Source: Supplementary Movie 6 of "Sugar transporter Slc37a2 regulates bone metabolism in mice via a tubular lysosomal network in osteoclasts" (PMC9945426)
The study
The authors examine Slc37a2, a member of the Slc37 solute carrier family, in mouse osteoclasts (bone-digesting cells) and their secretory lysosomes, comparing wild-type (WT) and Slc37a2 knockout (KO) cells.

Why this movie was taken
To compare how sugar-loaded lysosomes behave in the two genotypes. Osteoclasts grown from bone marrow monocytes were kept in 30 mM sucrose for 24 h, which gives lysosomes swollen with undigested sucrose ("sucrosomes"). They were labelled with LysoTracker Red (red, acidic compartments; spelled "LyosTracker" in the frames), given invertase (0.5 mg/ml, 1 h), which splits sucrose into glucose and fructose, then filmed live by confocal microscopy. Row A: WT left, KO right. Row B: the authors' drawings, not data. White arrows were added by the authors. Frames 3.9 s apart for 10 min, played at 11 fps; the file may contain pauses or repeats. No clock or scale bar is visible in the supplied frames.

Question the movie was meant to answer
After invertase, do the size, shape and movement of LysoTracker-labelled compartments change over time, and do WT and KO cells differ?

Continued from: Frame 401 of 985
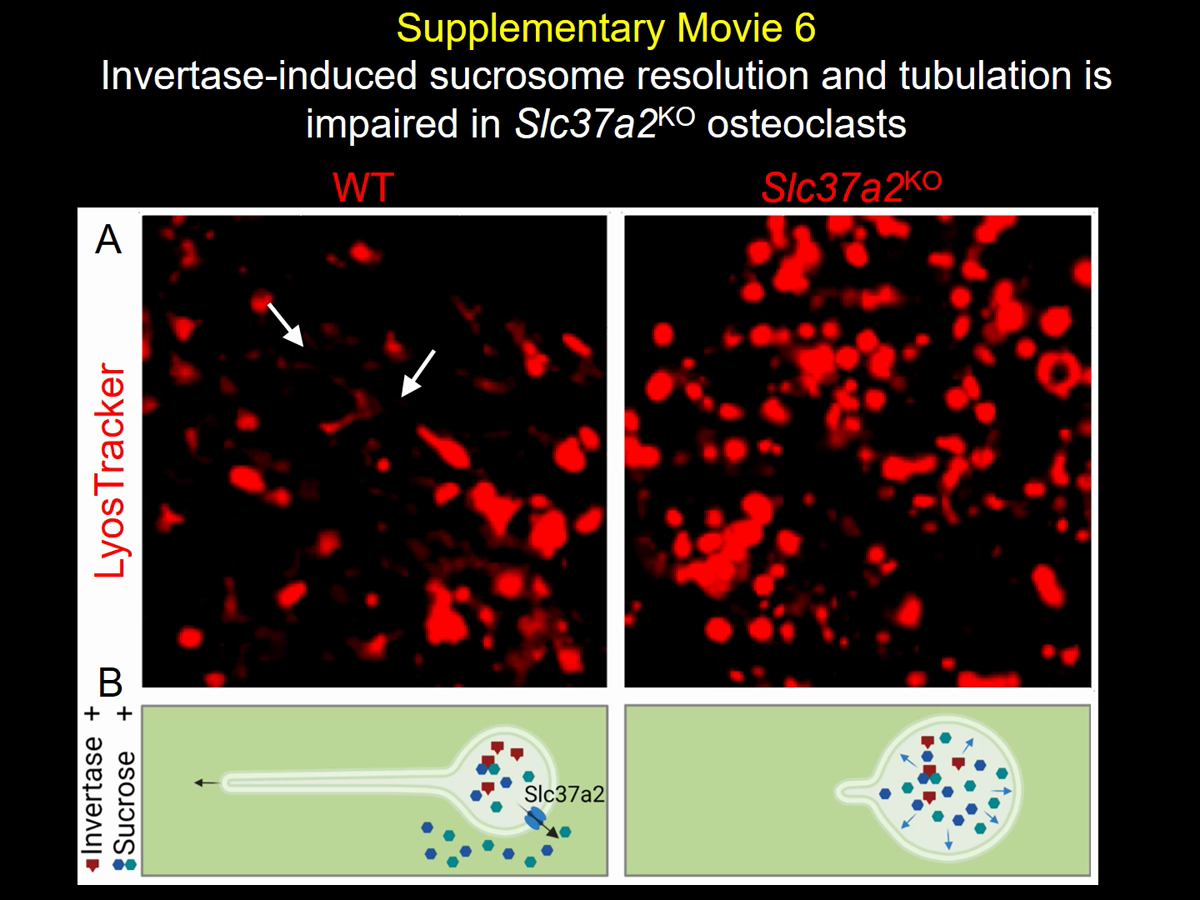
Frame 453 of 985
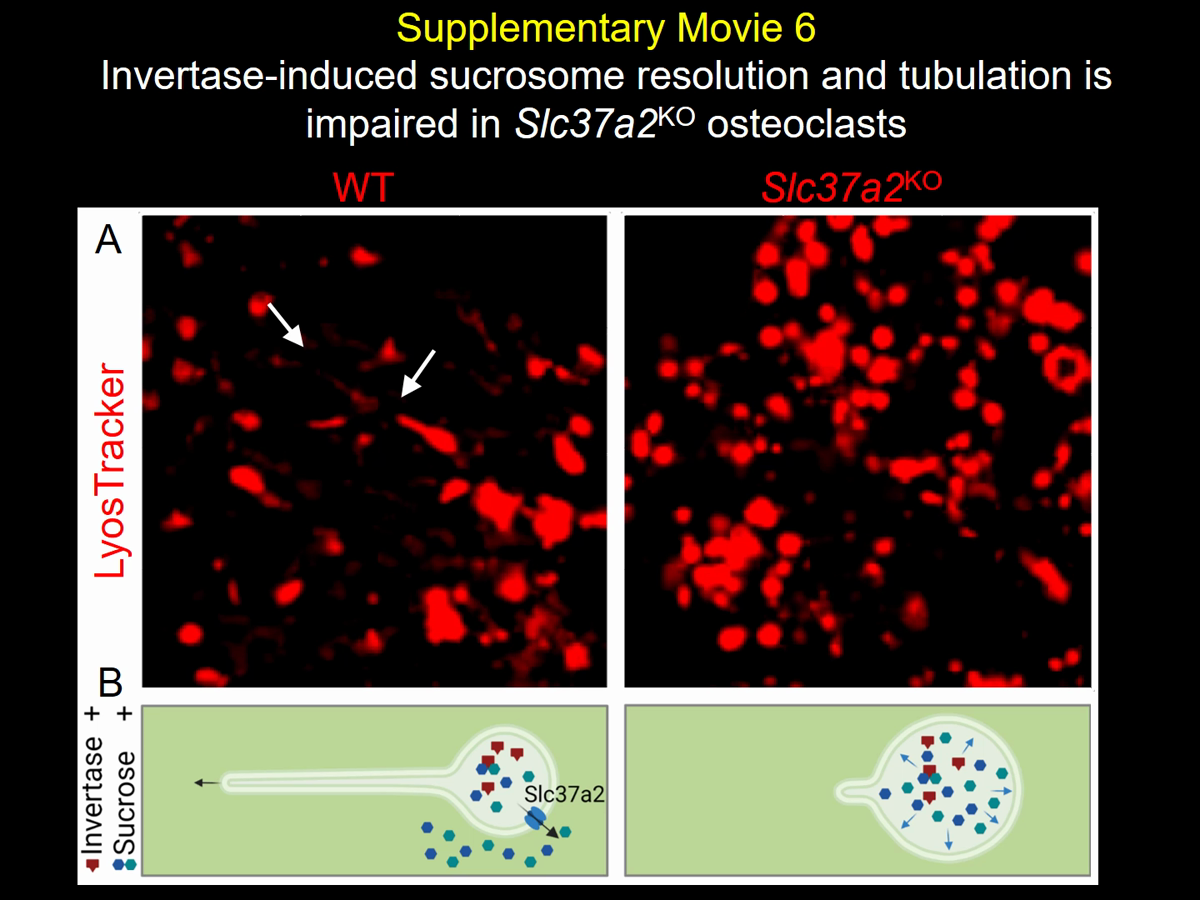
WT lysosomes keep drawing out and breaking thin membrane, and no form lasts. The process rebuilt between the arrows stays oblique at first, then comes apart: its lower end becomes a short, separate rod, leaving a small body behind. From that body a dim, beaded strand runs outward near the old upper arm. Fission fits the separation, though a neck that thinned below detection or left focus would look alike. Beside it, the plump spindle narrows again into a drumstick with a long taper toward that same area, a further round of the pull-and-release seen earlier, probably driven by motors.

KO lysosomes still deform too. The smooth oval low in the cell lengthens again into a thick rod, so its rounding was reversible, and the strand below the central chain shortens, lengthens and shortens again. All KO lysosomes keep shifting together, toward the side where the rimmed compartment lies, and the opposite upper corner is emptying. That common motion reports the cell or stage moving, not organelle traffic. One low body gradually dims and blurs, from focal drift or weakening acidity. The rimmed compartment's dark centre narrows slightly, but its outline holds, as in earlier reversible changes, giving no clear resolution.

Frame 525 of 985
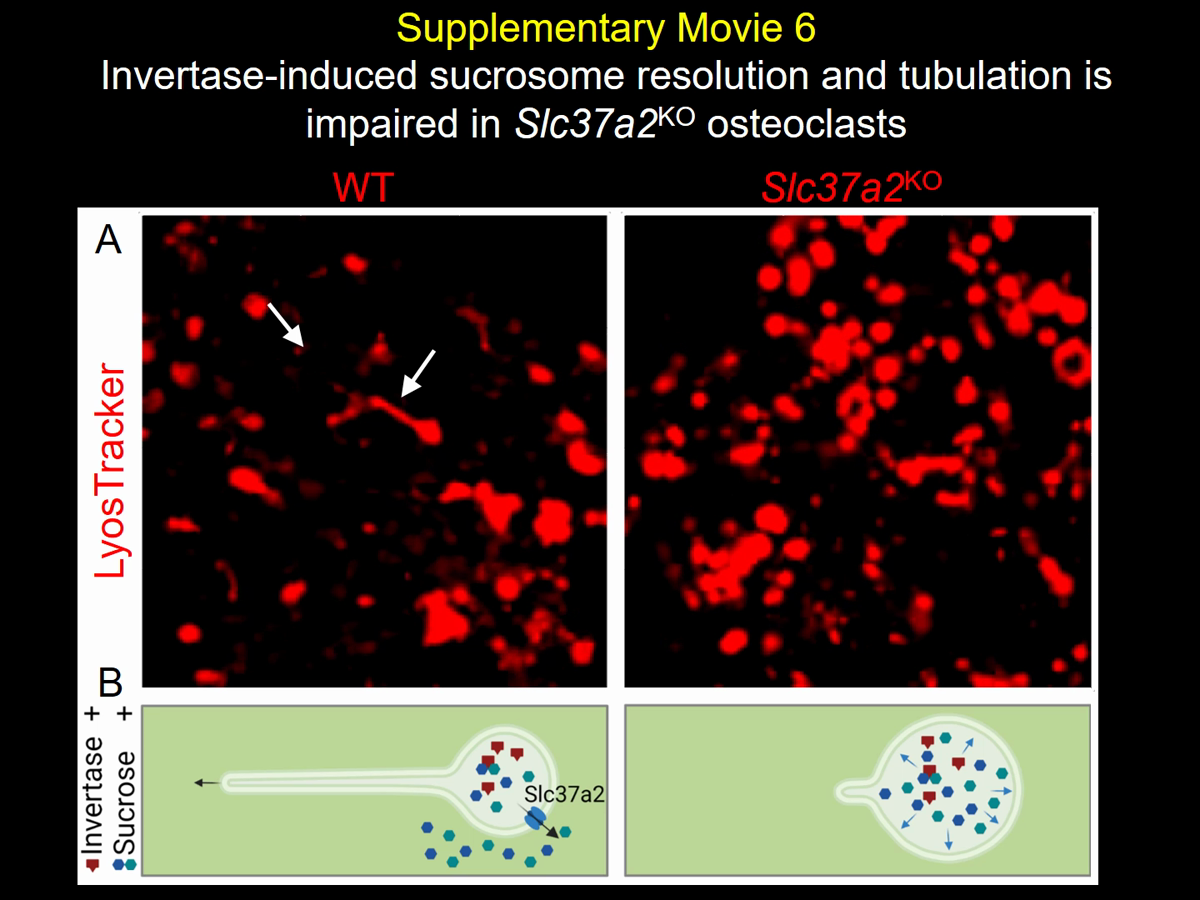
WT lysosomes again draw compact membrane into a tubule, and this time the result spans neighbours. The drumstick-shaped body keeps its taper for much of the interval, then quickly stretches into a small round bulb with a long, thin neck. The neck now bends and meets an irregular process beside it, where the separate rod had been. The plump part shrinks as the neck lengthens, so membrane probably flows from body to tubule under motor pull. The join could be fusion or simple contact. A lower lysosome also thins into a curved strand.

KO lysosomes stay bulkier. Bodies in the central chain join into a thick bar, and a faint strand at its end comes and goes. Below the upper cluster, a curved profile closes into a second rim around a dark centre. That may be small lysosomes arranging themselves or a swollen compartment entering focus, so a ring alone does not prove a sucrosome. The original one persists, its centre open again.

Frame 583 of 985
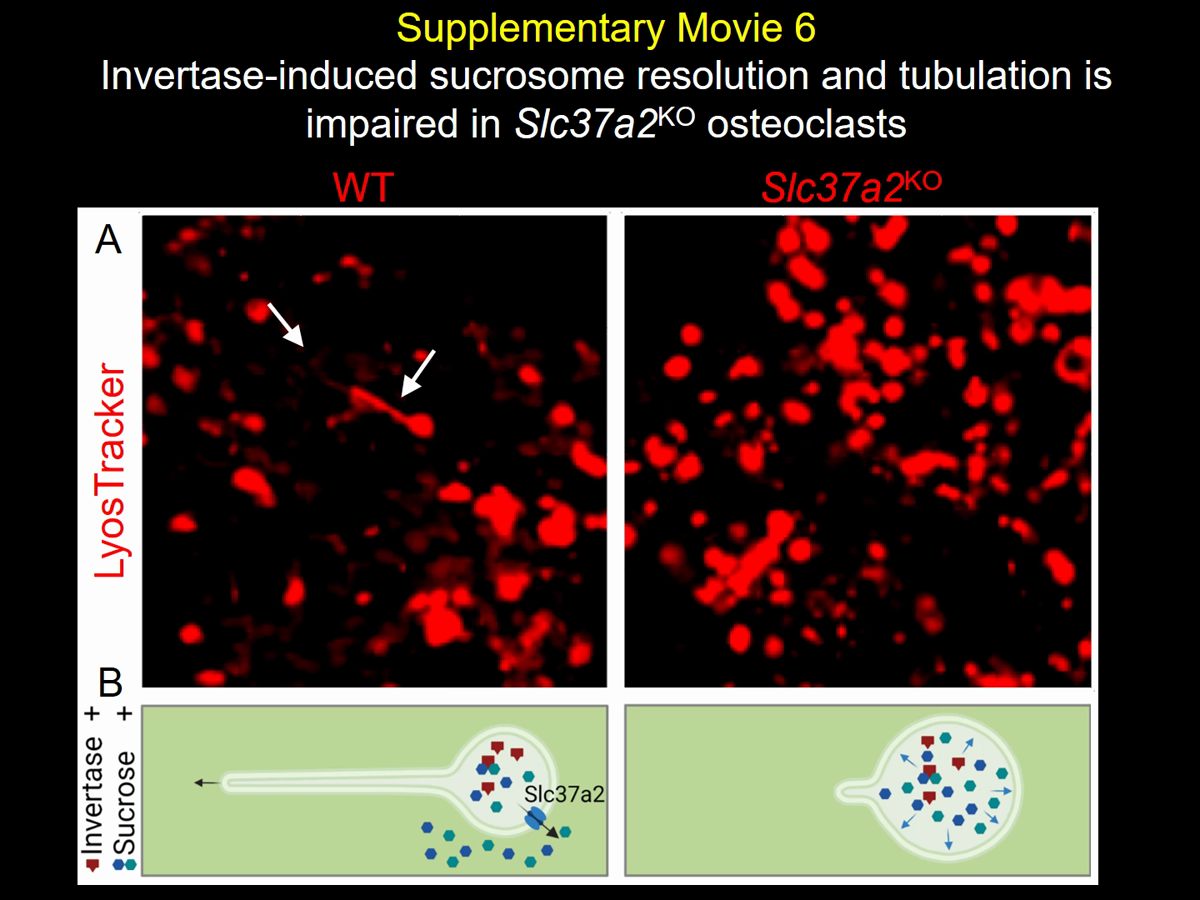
The WT tubule holds its join with the irregular neighbouring process for most of this interval, then parts from it. The two form one continuous bent profile about as thick as the neck, until the connection thins and breaks in the last views. Fusion followed by fission would explain that, although long contact between two tubules would look alike. The bulb creeps only slightly toward the neck. A dim, thin strand appears beyond the bend, running toward the other arrow along roughly the path of the old bent tubule. Motors pulling along the same microtubule track would explain that reuse, though lysosomes or a strand returning to focus could contribute. Elsewhere, the curved WT strand low in the cell fades.

KO lysosomes keep rearranging without making a comparable tubule. The second ring quickly opens into an arc and then resolves into compact bodies, favouring a temporary grouping of lysosomes over a sucrosome. The thick central bar shortens, while the large lower cluster packs into an oblique bar, probably by crowding. The original rimmed compartment, now partly at the field's edge, keeps its dark centre, with no sign of resolution.

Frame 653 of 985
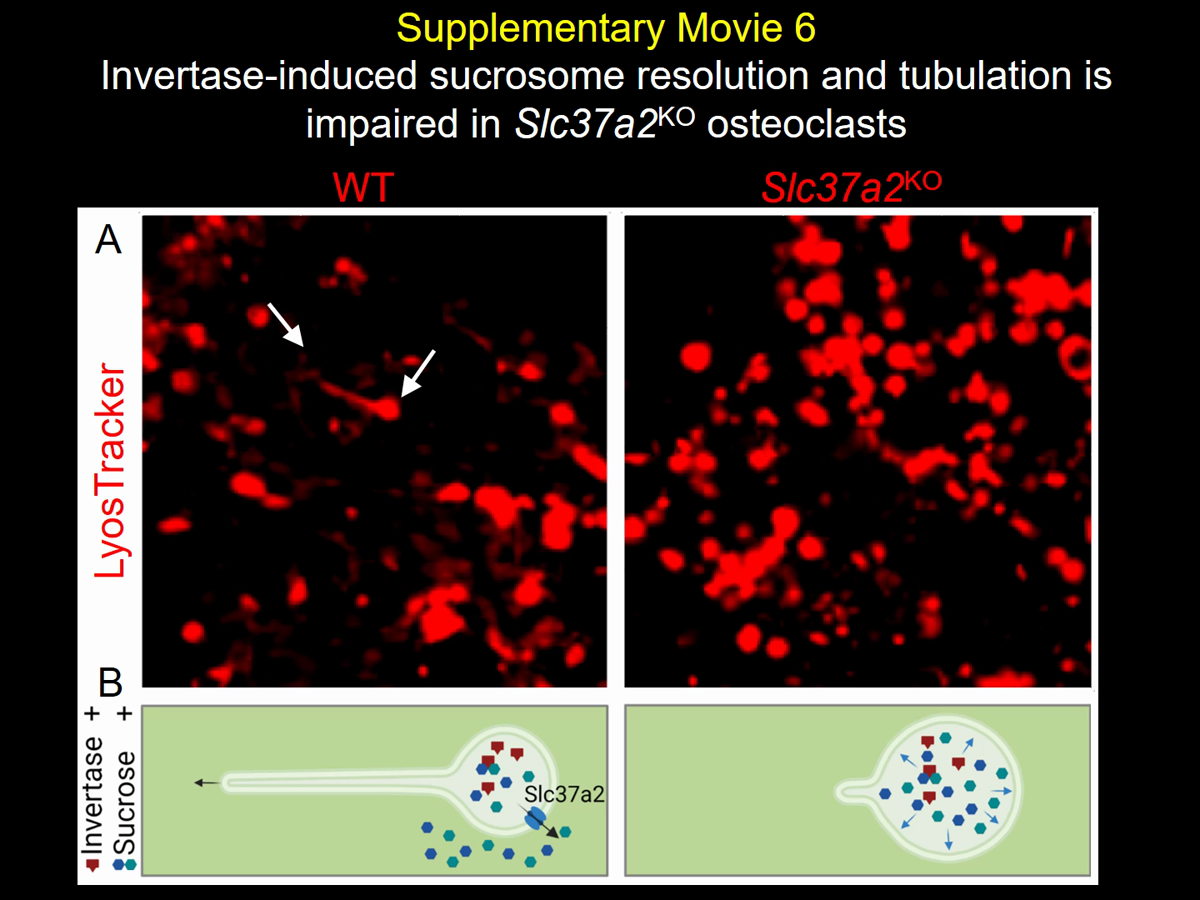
The WT tubulating lysosome now moves as a whole, with its tubule leading. The bright neck first lengthens toward the other arrow while the bulb barely moves. The bulb then advances about four times farther in the last third of the interval, along the line of its tubule, and closes on the tip, so the bright length shrinks by about a fifth from its peak. This tip-first, body-later order suggests motors pulling the tubule along a microtubule until the bulb is dragged after it, although the bulb could be carried by motors of its own. The neighbouring process it parted from curls into a small ring, which reopens. A meshwork of fine, dim acidic lysosomes now drifts in at the upper corner beyond the leading end, from another part of the cell, a neighbouring cell or another focal depth.

KO lysosomes make another short-lived attempt: a thin strand drops from the central cluster, then gives way to a chain of rounded bodies, through fission or simple realignment. A clump at the cell's edge briefly rings a dark gap before dispersing. The rimmed compartment keeps an open centre, but the field's edge cuts its rim, so its full size can no longer be measured. The oblique bar stays packed.

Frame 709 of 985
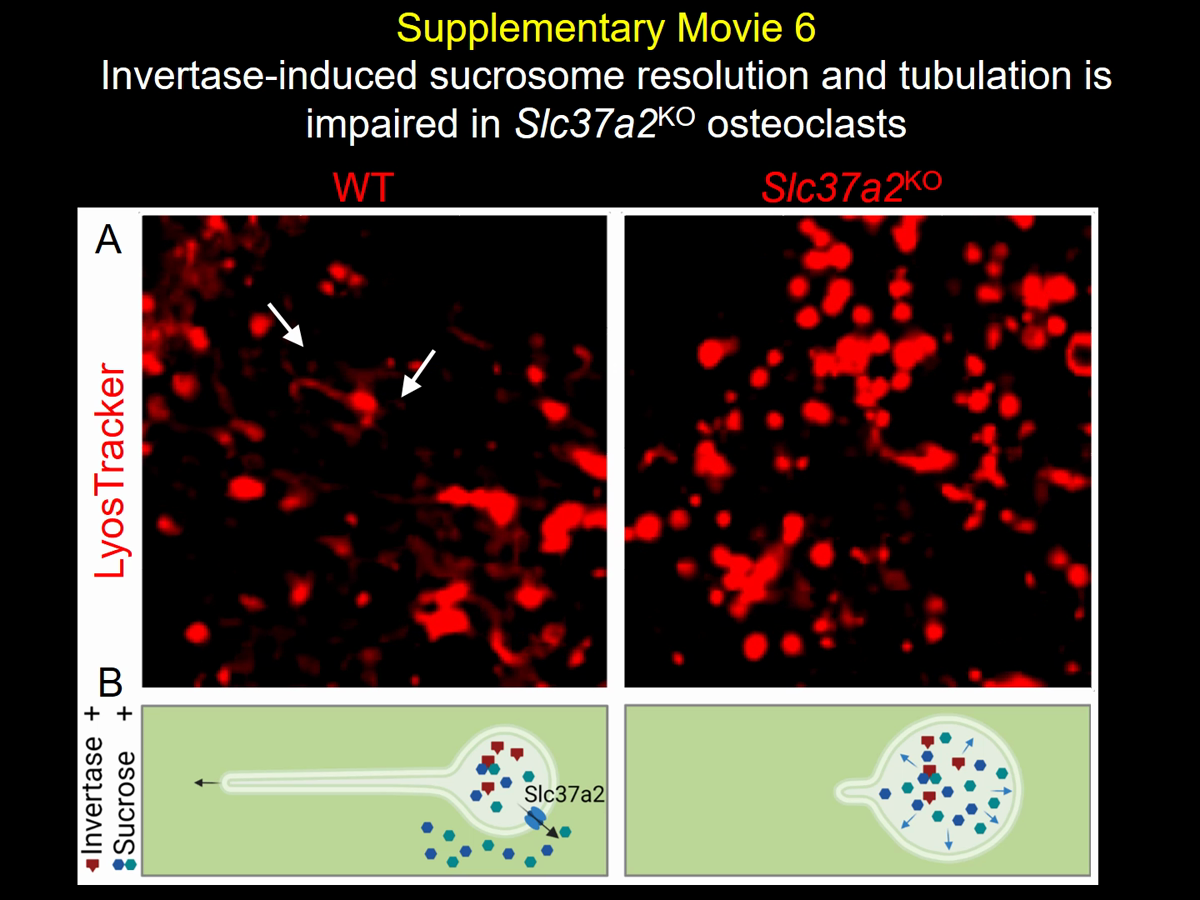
The WT tubulating lysosome keeps travelling behind its tubule, which thins, bends and then brightens again. The bulb scarcely moves at first, then shifts faster in the last views, again toward the other arrow. Ahead of it the neck curls into a hook near the path of the old bent tubule, as expected if motors pull membrane along a curved or crossing microtubule. A pre-existing strand aligning with the tip could look similar. Irregular membrane also gathers above and below the bulb, so this lysosome may be pulled at several points or meeting neighbours. The fine acidic meshwork at the upper corner thickens. Elsewhere in WT, an oval body meets the large cluster and forms a bar with it, by contact or fusion.

A KO lysosome makes a curved, tapering form: the thick central bar gains a tail that reaches the cluster above. The tail then thins and weakens as its far end splits into a fork, so neighbouring lysosomes probably contribute. A thin, curved KO rod also comes into view at the cell's left edge and persists. Slc37a2 loss therefore limits tubulation without abolishing it. The rimmed compartment stays open but is increasingly cut off by the field's edge, so its size cannot be judged.

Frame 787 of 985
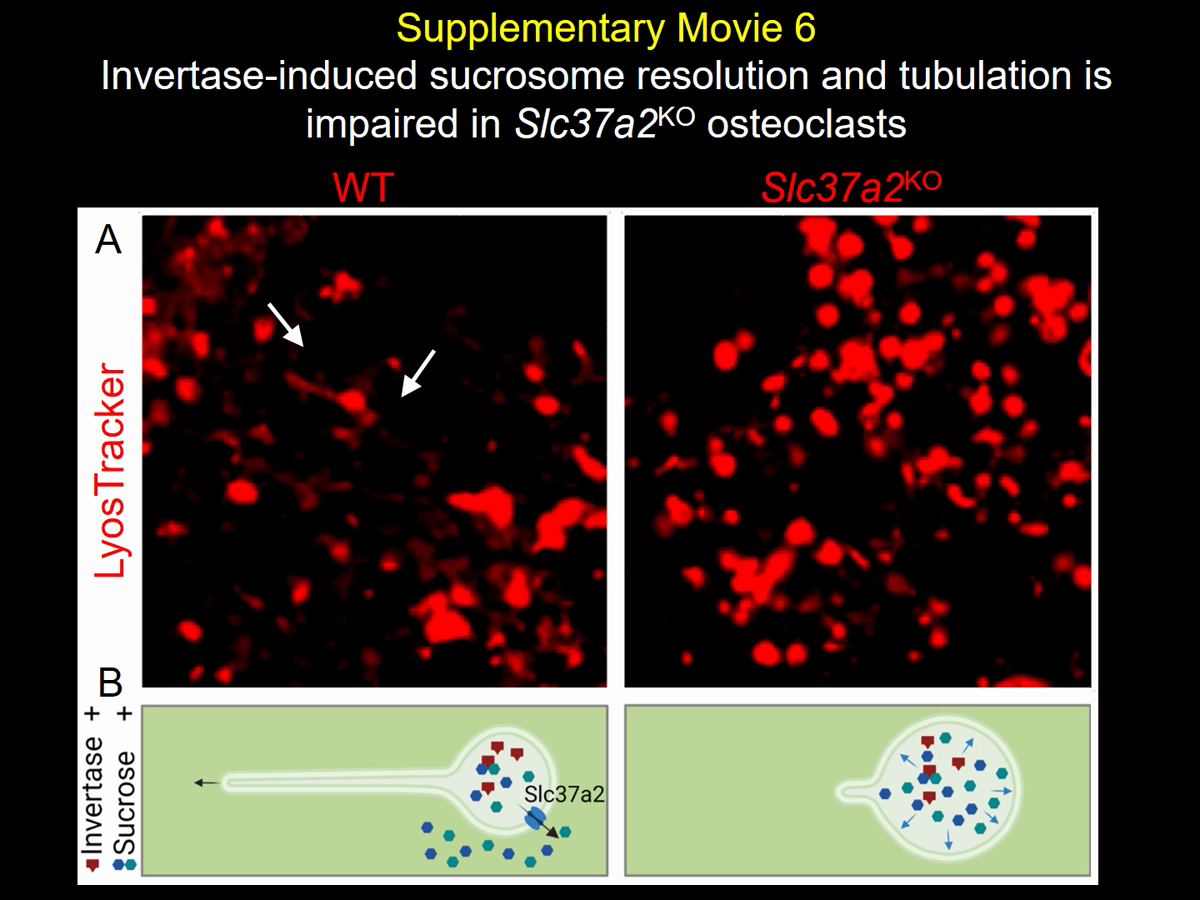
The WT tubulating lysosome has slowed, holding its tubule while making little further progress. Its bulb creeps slightly farther along the same line and the neck remains attached and about as bright, but the hook ahead is lost and the neck ends straighter. Motors may have let go of the hooked tip, though fission of the hook or focal drift would look alike. A second, shorter process now hangs from the rear of the bulb and bends back below it, so membrane may be drawn from both ends, unless this is a neighbour touching. The bar formed by the oval body and large cluster becomes a plumper, tapering mass, which fits fusion without excluding tight overlap. Thin WT strands elsewhere fade.

KO lysosomes lose one of their more tubule-like forms: the central bar's tail weakens and breaks up early, and the body shortens into a spindle and then an irregular lump. The thin rod at the cell's left edge persists through the interval. It touches the larger body beside it, looking for a time like that body's own process, and then lies separate again, so contact is likelier than growth and fission. The rimmed compartment has almost left the field, so its fate cannot be judged.

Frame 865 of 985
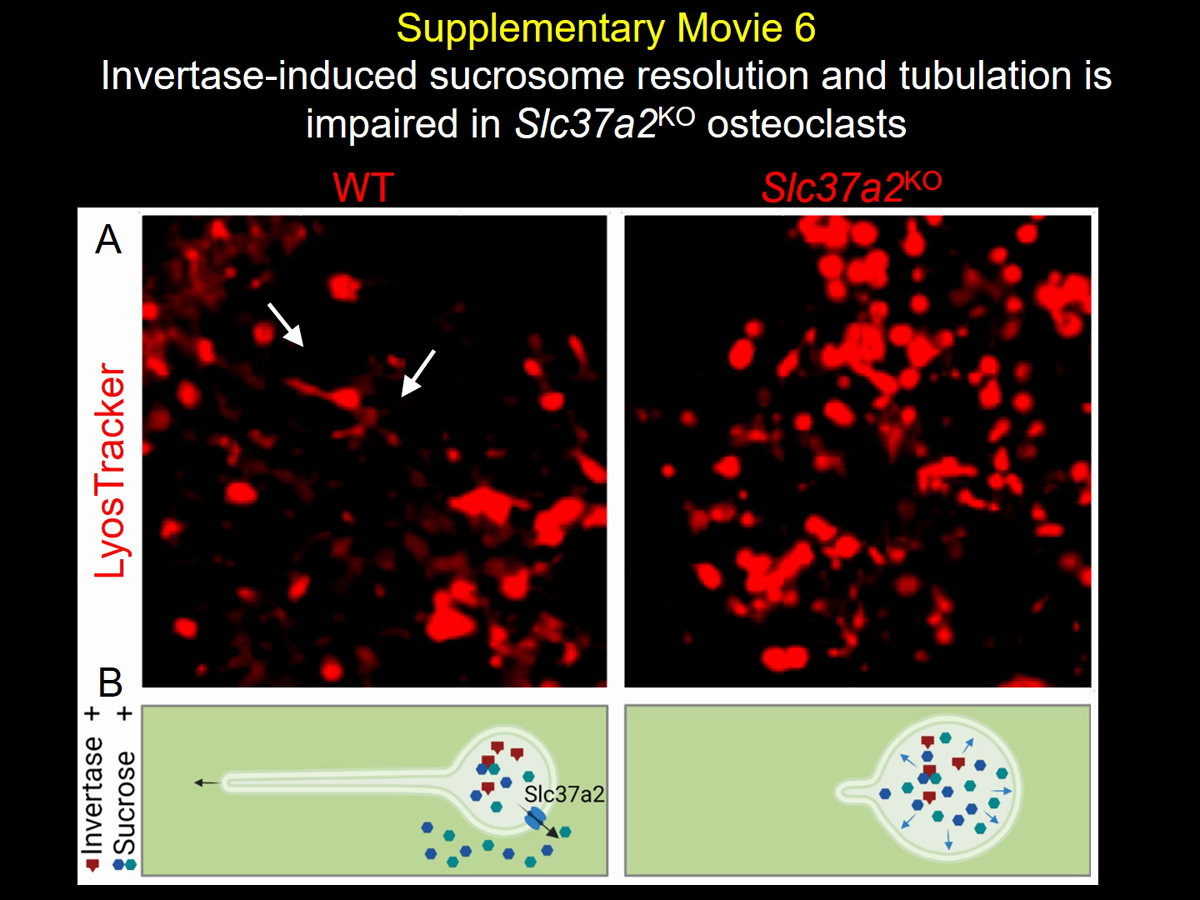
The WT tubulating lysosome now holds its stretched shape with little further travel. Its bulb edges along the same line while the tubule's far end barely advances, and the bulb tapers more smoothly into the neck. Sustained anchoring on a microtubule, with membrane still drawn from the body, would explain this. The neck brightens and its faint tip reaches farther midway, then recedes, so it has not simply been released. From the rear of the bulb, nearly opposite the neck, a long thin strand appears, separates by a gap and then shortens back toward the bulb. A tubule pulled out on the trailing side and cut or released would do this, although a neighbouring tubule passing under the bulb could look alike. Near the top of the cell, an irregular WT cluster gathers into a compact body.

KO lysosomes briefly line up as a beaded chain running down from the central cluster, which soon separates, favouring alignment over a true tubule. Later, small bodies beneath that cluster form a short, thick, oblique bar, probably by touching or fusing. The low packed bar remains lumpy, and the rimmed compartment has left the field unresolved.

